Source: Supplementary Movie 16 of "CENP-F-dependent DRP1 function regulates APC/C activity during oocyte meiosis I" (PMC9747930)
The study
The authors remove or overexpress proteins in mouse oocytes maturing in culture, among them DRP1 (known for its role in mitochondrial fission) and APC2 (a subunit of the APC/C ubiquitin ligase), and test what this does to the metaphase-to-anaphase transition of meiosis I.

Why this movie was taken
It is the control for a set in which oocytes received Apc2 mRNA, or Apc2 plus Drp1 mRNA. One live oocyte (B6D2 F1 mouse) injected with control mRNA is filmed in a single panel by live-cell fluorescence imaging with a 40x objective. It also received mCherry-securin mRNA; red is mCherry-tagged securin, an APC/C substrate, and its brightness reports how much of the tagged protein is present. No DNA, spindle or membrane marker is mentioned. The printed clock gives hours:minutes after nuclear envelope breakdown, from 00:00 to 09:48, in 30 frames (about 20 min apart if evenly spaced). No scale bar is visible in the first and last frames.

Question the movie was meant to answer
Does the level of tagged securin change over time in a control oocyte, and if so when and how?

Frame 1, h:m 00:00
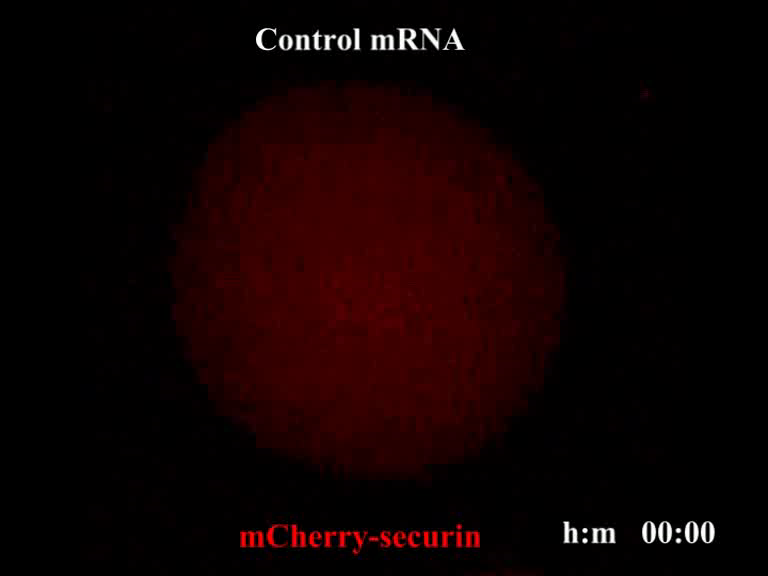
This mouse oocyte has just broken down its nuclear envelope and left prophase arrest, and it already holds a pool of mCherry-securin, seen as dim signal spread through the whole round cell and clearly above the empty medium. No nucleus-shaped region of enrichment or exclusion stands out, which fits a nucleus already open to the cytoplasm, though so dim a signal could hide one. The stronger centre probably reflects the greater thickness of a sphere.

From other work, securin binds and inhibits separase, the protease that cleaves cohesin along chromosome arms so that homologous chromosomes can part. Cdk1–cyclin B drives spindle assembly over several hours, while the spindle checkpoint restrains APC/C-Cdc20. When that restraint eases, APC/C ubiquitinates securin and cyclin B1 and the proteasome destroys them. In mouse oocytes this destruction can begin in late prometaphase, more than two hours before separase becomes active, because securin is in excess over separase (PMC8280194). Anaphase I and polar body extrusion follow.

The tagged protein is made from injected mRNA, so its brightness reports the balance between translation and destruction. Some was evidently made before envelope breakdown; elsewhere, injected securin accumulates even in oocytes held in prophase (PMC8358270). Brightness here has no absolute scale, so it does not say how this pool compares with the cell's own securin. As the control, this cell will show how the balance runs without added APC2 or DRP1. Chromosomes and spindle are unlabelled, so their state can only be inferred.

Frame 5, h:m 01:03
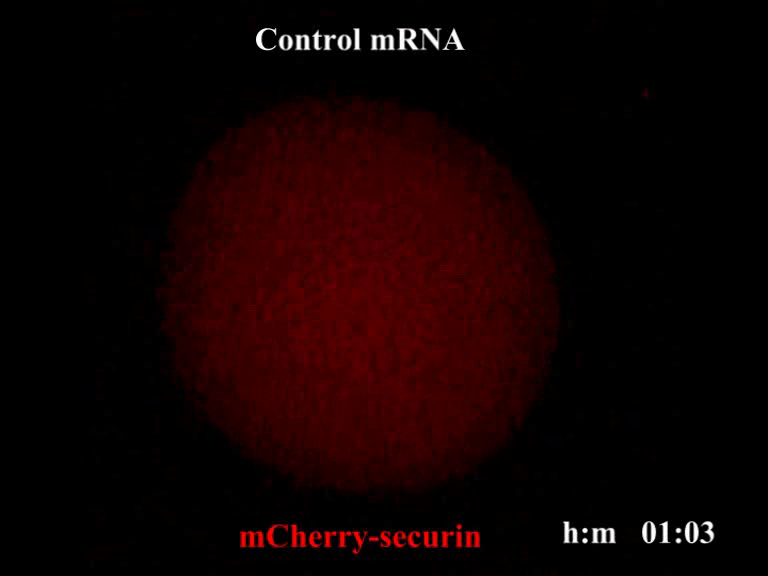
The oocyte is accumulating securin: over the first hour after envelope breakdown, the mCherry-securin signal rises steadily by about 17%, in similar proportion at the centre and the margin. Translation of the injected mRNA is therefore probably outpacing destruction. The rise continues in the same direction at each new time point and the cell keeps its apparent size, so neither flicker nor a focus shift is a likely cause. Because mCherry takes time to mature, some of the gain may come from protein made earlier.

Net accumulation suggests that APC/C is not yet removing securin quickly, though it does not rule out slow turnover. In other mouse oocyte studies, Cdk1 activity is still climbing at this stage, microtubules are only beginning to organise around the chromosomes, and unattached kinetochores can keep APC/C-Cdc20 in check. The cell stays round, with no polar body, and the tagged securin remains diffuse, with no visible spindle-like or chromosome-like concentration.

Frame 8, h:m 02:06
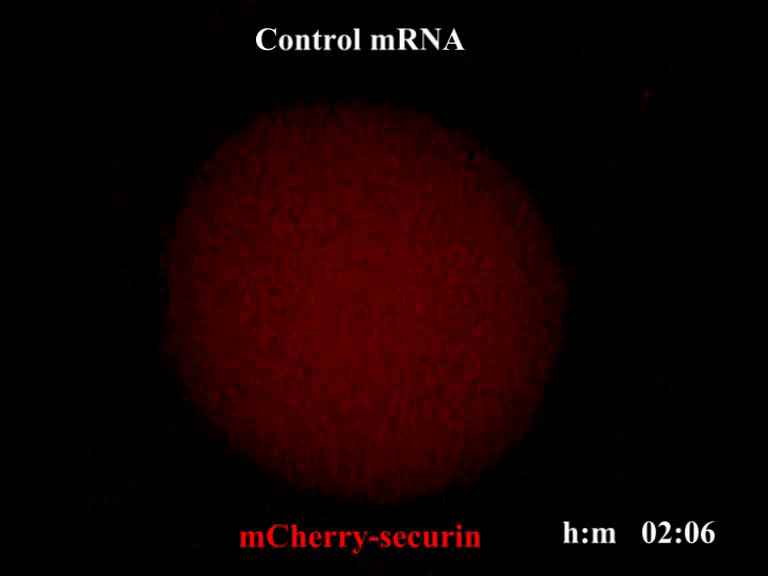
The oocyte is still in the net-accumulation phase. Its mCherry-securin pool grows by about another 10% between 01:03 and 02:06, brightening at centre and margin alike with no drop along the way. The apparent pause from 01:24 to 01:45 says nothing about securin, because the same image is shown under both times. The cell's apparent size is unchanged, so focus is an unlikely cause, and nothing suggests that bulk destruction has begun.

Supply therefore probably still exceeds APC/C-driven loss. In other mouse oocytes, microtubules at this stage are organising into a bipolar spindle while most bivalents still lack stable end-on attachments, so checkpoint signalling is expected to restrain APC/C-Cdc20. A growing securin reserve would help keep separase inhibited and cohesin intact meanwhile, although how much of the tagged pool binds separase is unknown. Securin stays diffuse through the cytoplasm, and the cell remains round without a polar body, consistent with a cell well before anaphase I.

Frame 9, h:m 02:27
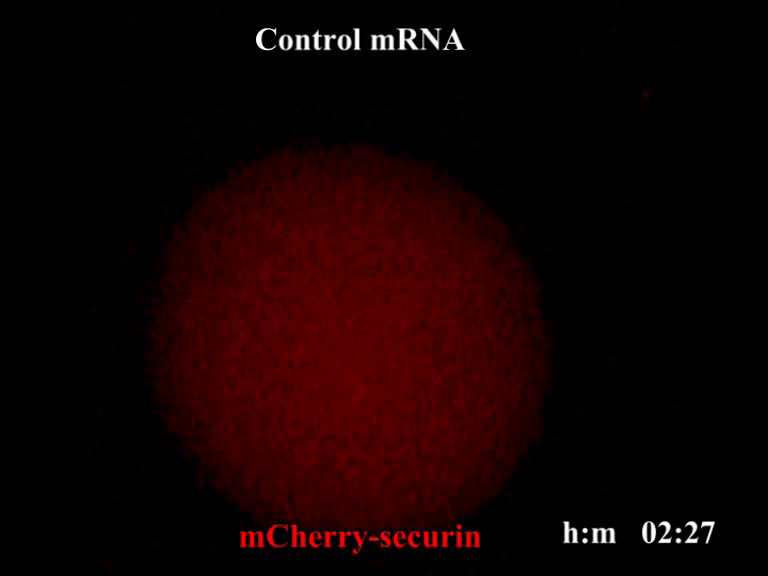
The oocyte goes on adding to its securin pool, by about 3% over these 21 minutes, with mCherry-securin still spread through the cytoplasm. That is close to the pace of the earlier intervals, so the accumulation has not clearly paused, though one step this small cannot fix a rate. The whole cell has shifted by about a quarter of its radius without changing size or shape, most likely drifting in the dish or with the stage. Its unchanged outline makes a large focus change unlikely, but a slight one could alter so small a gain.

Supply of the tagged protein therefore still seems to run slightly ahead of removal. This is compatible with APC/C-Cdc20 being largely restrained while, as known from other mouse oocytes, the spindle is still being organised and stable kinetochore attachments are few. The cell is round with no polar body, so nothing suggests that it has approached anaphase I.

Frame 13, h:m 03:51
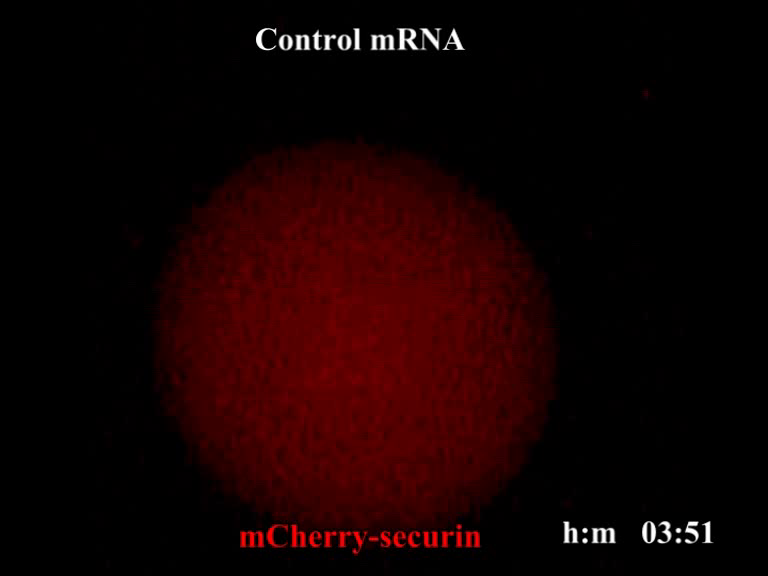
The oocyte enlarges its securin pool by about 8% between 02:27 and 03:09, and then shows no further gain at 03:51. The mCherry-securin image at 03:30 repeats the one at 03:09, so the standstill rests on a single new time point. It could be a short pause or ordinary variation, and it does not establish a plateau.

Across the interval as a whole, translation still outpaces removal of the tagged protein. If the pause is real, either translation slowed briefly or some securin is already being turned over; brightness alone cannot separate these. Bulk APC/C-driven destruction has not visibly begun. In other mouse oocytes, a bipolar spindle is typically present by about this time while many kinetochore attachments are still being corrected, so checkpoint restraint of APC/C-Cdc20 is probably still substantial. Securin remains diffuse, and the round cell shows no polar body.

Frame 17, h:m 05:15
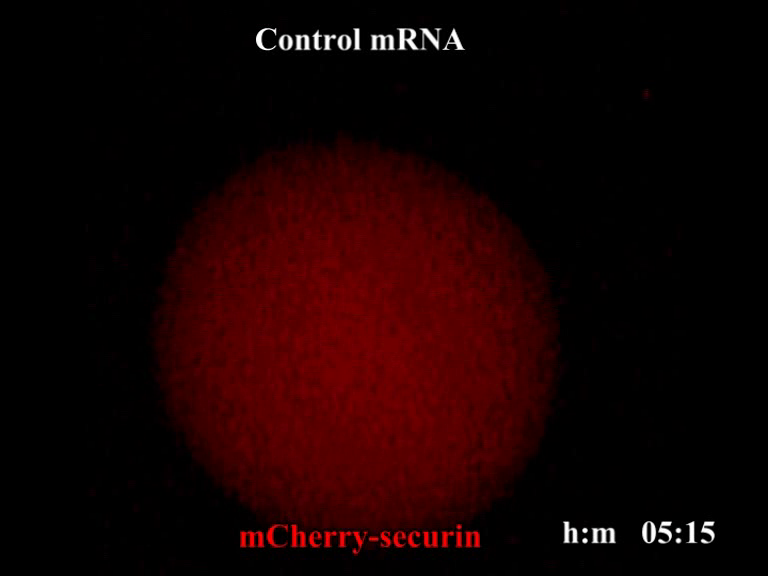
The oocyte adds to its securin pool at a good pace: mCherry-securin brightens by about 12% across the whole cytoplasm between 03:51 and 04:54, with a gain at each new time point. The injected mRNA is evidently still being translated. The standstill at 03:51 was therefore brief or only variation. The picture at 05:15 repeats that at 04:54, so the lack of change between them is not evidence of levelling.

Supply exceeds removal, so APC/C has not begun bulk destruction of the tagged protein about five hours after envelope breakdown. In other mouse oocytes, kinetochore–microtubule attachments are stabilising around now and checkpoint signalling is weakening, though enough restraint probably remains here to keep securin high and separase inhibited. Injected securin elsewhere peaked about 6–7 hours after release from prophase arrest (PMC8358270), so continued accumulation here is not unusual. Securin stays diffuse and the cell round, with no polar body, so nothing visible indicates anaphase I.

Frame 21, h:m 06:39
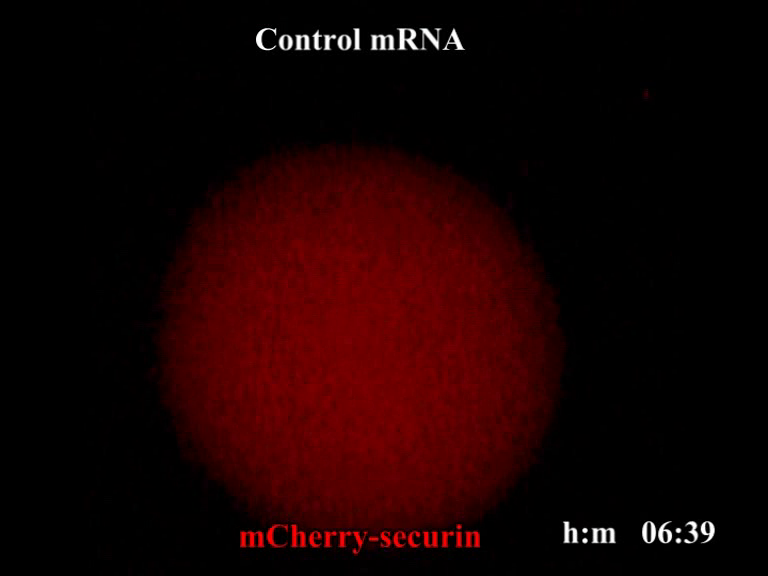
The oocyte keeps building its securin pool: mCherry-securin is about 10% brighter at 06:39 than at 05:15, with a gain at every time point between and the highest level so far. From envelope breakdown to here the rise has been nearly straight, by roughly 11% of the starting level per hour. The last two steps are somewhat smaller than the earlier ones, which hints at slowing without showing it.

Translation of the tagged protein is therefore still ahead of its removal, and APC/C-Cdc20 has produced no net loss. Enough securin probably remains to inhibit separase. In other mouse oocytes, checkpoint signalling weakens around this stage and securin destruction can start in late prometaphase, before the checkpoint is fully satisfied (PMC8280194). Some turnover could thus be hidden beneath the rise. The cell is still round, with diffuse securin and no polar body, so there is no visible sign of meiotic exit.

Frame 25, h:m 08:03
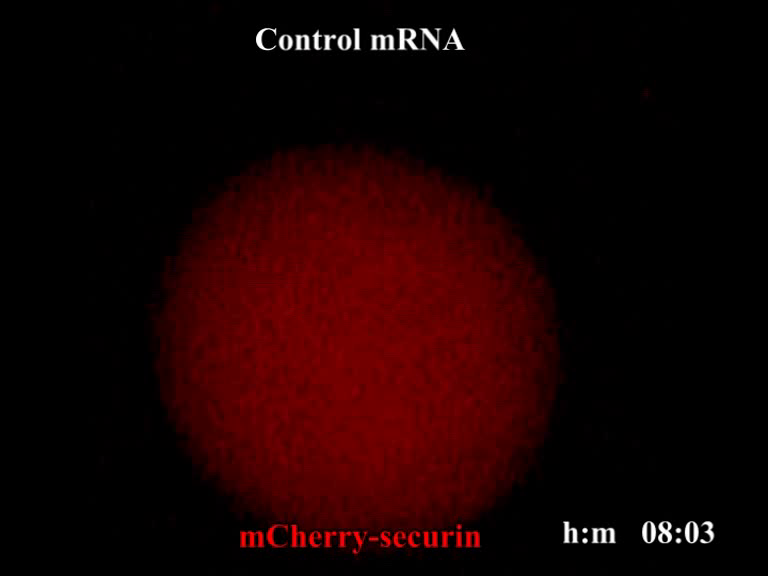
The oocyte's accumulation of securin slows and reaches a peak. mCherry-securin gains only about 2% between 06:39 and 07:42, then is about 2% dimmer at 08:03. The image at 07:00 repeats that at 06:39, but the small steps at 07:21 and 07:42 show the slowing independently. The dip at 08:03 is close to frame-to-frame variation, so it is only a possible first sign of net loss; a small focus change could also produce it. Removal now roughly matches supply.

If the dip is real, APC/C-Cdc20 is probably being released from checkpoint restraint and starting to ubiquitinate securin, but most of the tagged pool remains and could still inhibit separase. In other mouse oocytes the excess of securin over separase is removed first (PMC8280194), so early loss need not mean that separase is being freed.

The cell keeps its size and its slightly uneven outline, including one flatter stretch that it has had since the start, and no polar body is visible. The outline therefore gives no sign that the spindle has reached the cortex.

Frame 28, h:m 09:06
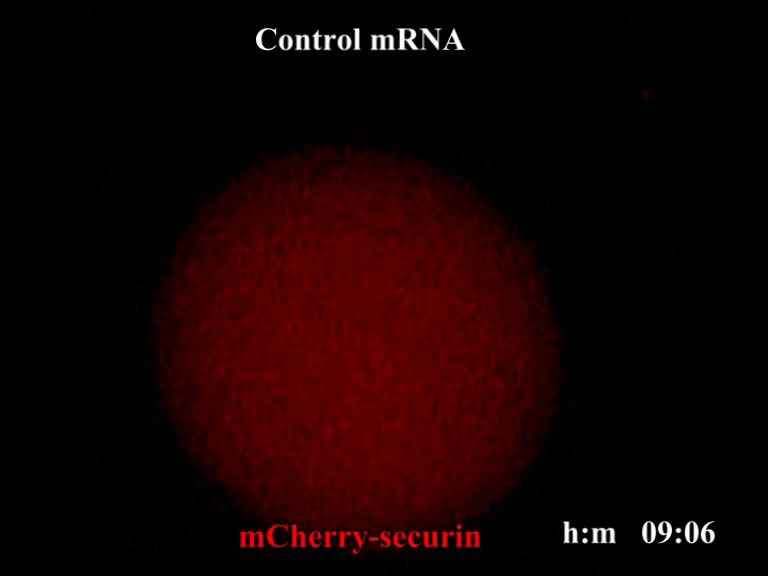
The oocyte has moved into net loss of securin: mCherry-securin falls by about 5% from 08:03 to 08:24 and by a further 12% by 09:06, across the whole cytoplasm. The image at 08:45 repeats that at 08:24, so the apparent hold between the two drops is not a pause in destruction. With both drops real, the faint dip at 08:03 was probably the start of the decline, and loss is speeding up. The cell keeps its size and position and dims at its centre as well as its margin, so a focus shift is a less likely cause. Bleaching should act gradually from the start, which fits an accelerating late loss poorly.

Removal of the tagged protein now exceeds supply, probably because checkpoint restraint has eased and APC/C-Cdc20 is ubiquitinating securin for the proteasome. The diffuse loss fits destruction throughout the cytoplasm. About four fifths of the peak pool remains, so separase may still be largely inhibited. No part of the margin bulges and no polar body is visible; whether homologues have begun to separate cannot be seen.

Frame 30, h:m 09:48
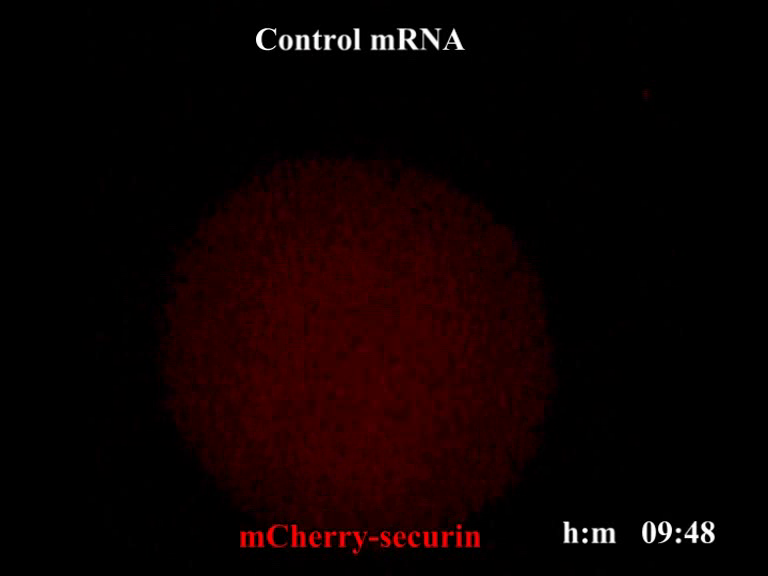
The oocyte is now destroying securin in earnest, and faster with each step: mCherry-securin falls by about 19% by 09:27 and by a further 28% by 09:48. The pool ends at a little under half its peak and slightly below its level at envelope breakdown. With 08:24 and 09:06 these make four falling time points, so the decline is secure. Bleaching alone is unlikely, because the same imaging allowed hours of accumulation.

APC/C-Cdc20 is probably now active enough for proteasomal loss to far outrun translation. A drop in translation could add to the fall but could not cause it alone, since existing protein must be removed. The cell's outline seems slightly smaller, most likely because its thin, dim margin is fading into the background.

The control therefore accumulates tagged securin for hours, passes through a short peak around 07:42, then loses it from about 08:24 onward. Signal remains at the end, so destruction is incomplete. No polar body is visible, although the caption covers part of the margin. In other mouse oocytes separase acts only in the last 20–30 minutes before polar body extrusion (PMC8280194), so this cell may not have reached that point; the movie shows neither separase activity nor anaphase I.

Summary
In meiosis I, securin inhibits separase until APC/C-Cdc20, released from checkpoint restraint, marks enough of it for destruction; separase can then cleave arm cohesin (known from other work). Here, mCherry-securin made from injected mRNA reports the balance between translation and removal.

The oocyte already held a diffuse pool at envelope breakdown (00:00), about 55% of its later peak, and enlarged it almost linearly until about 06:39. The rise slowed only then, peaking about 80% above the start at 07:42. After a 2% dip at 08:03, loss was clear by 08:24 and accelerated through 09:06, 09:27 and 09:48, ending at just under half the peak and about 86% of the starting brightness. APC/C-Cdc20 activation is the probable cause, although neither APC/C nor the checkpoint was observed. Securin stayed diffuse throughout, and no polar body was visible. Six images appear twice in succession, five of them under two different clock times, so the apparent pauses at 01:45, 03:30, 05:15, 07:00 and 08:45 are not biological and timings are good only to about one 21-minute step.

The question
Yes. Tagged securin in this control oocyte rises, passes through a short peak and then falls. The frames at 00:00, 02:06, 03:51, 05:15 and 06:39 show the rise, 07:42 the peak, and 08:24, 09:06, 09:27 and 09:48 the successive drops.

The movie answers clearly for direction and approximate timing, but only partly for the complete course: it ends while signal remains and is still falling. It cannot give the final level, prove that APC/C caused the loss, or show anaphase. It is also one cell. In the companion movies the single Apc2 oocyte peaks earlier, near 05:00, and is almost emptied before 08:00, whereas the Apc2 plus Drp1 oocyte declines slowly and still keeps about two thirds of its peak at 09:48; one cell each cannot establish an effect.

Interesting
First, the oocyte loses between about 08:45 and 09:48 as much as it gained in nearly eight hours, and each step is a larger fraction of what remains (about 12, 19 and 28%). This suggests rising APC/C activity rather than waning translation alone. I am confident of the asymmetry, less of its cause. Blocking APC/C with proTAME prevents securin loss in other oocytes (PMC8280194); doing so here should abolish the fall.

Second, accumulation slows for about an hour before clear loss. Translation may fade, or APC/C may already remove some securin, as in the late-prometaphase destruction of securin not bound to separase (PMC8280194). The slowing is moderately secure; its cause is open. Cycloheximide added then would expose hidden turnover, and a non-degradable mCherry control would report translation.

Third, no lasting local enrichment appears, although securin accumulates on the meiosis I spindle in other mouse oocytes (PMC8358270). The bright cytoplasm above and below a spindle may swamp it: here only an enrichment of about 20% or more would have stood out, so a weak spindle pool is not excluded. Confocal imaging with labelled microtubules would test this.

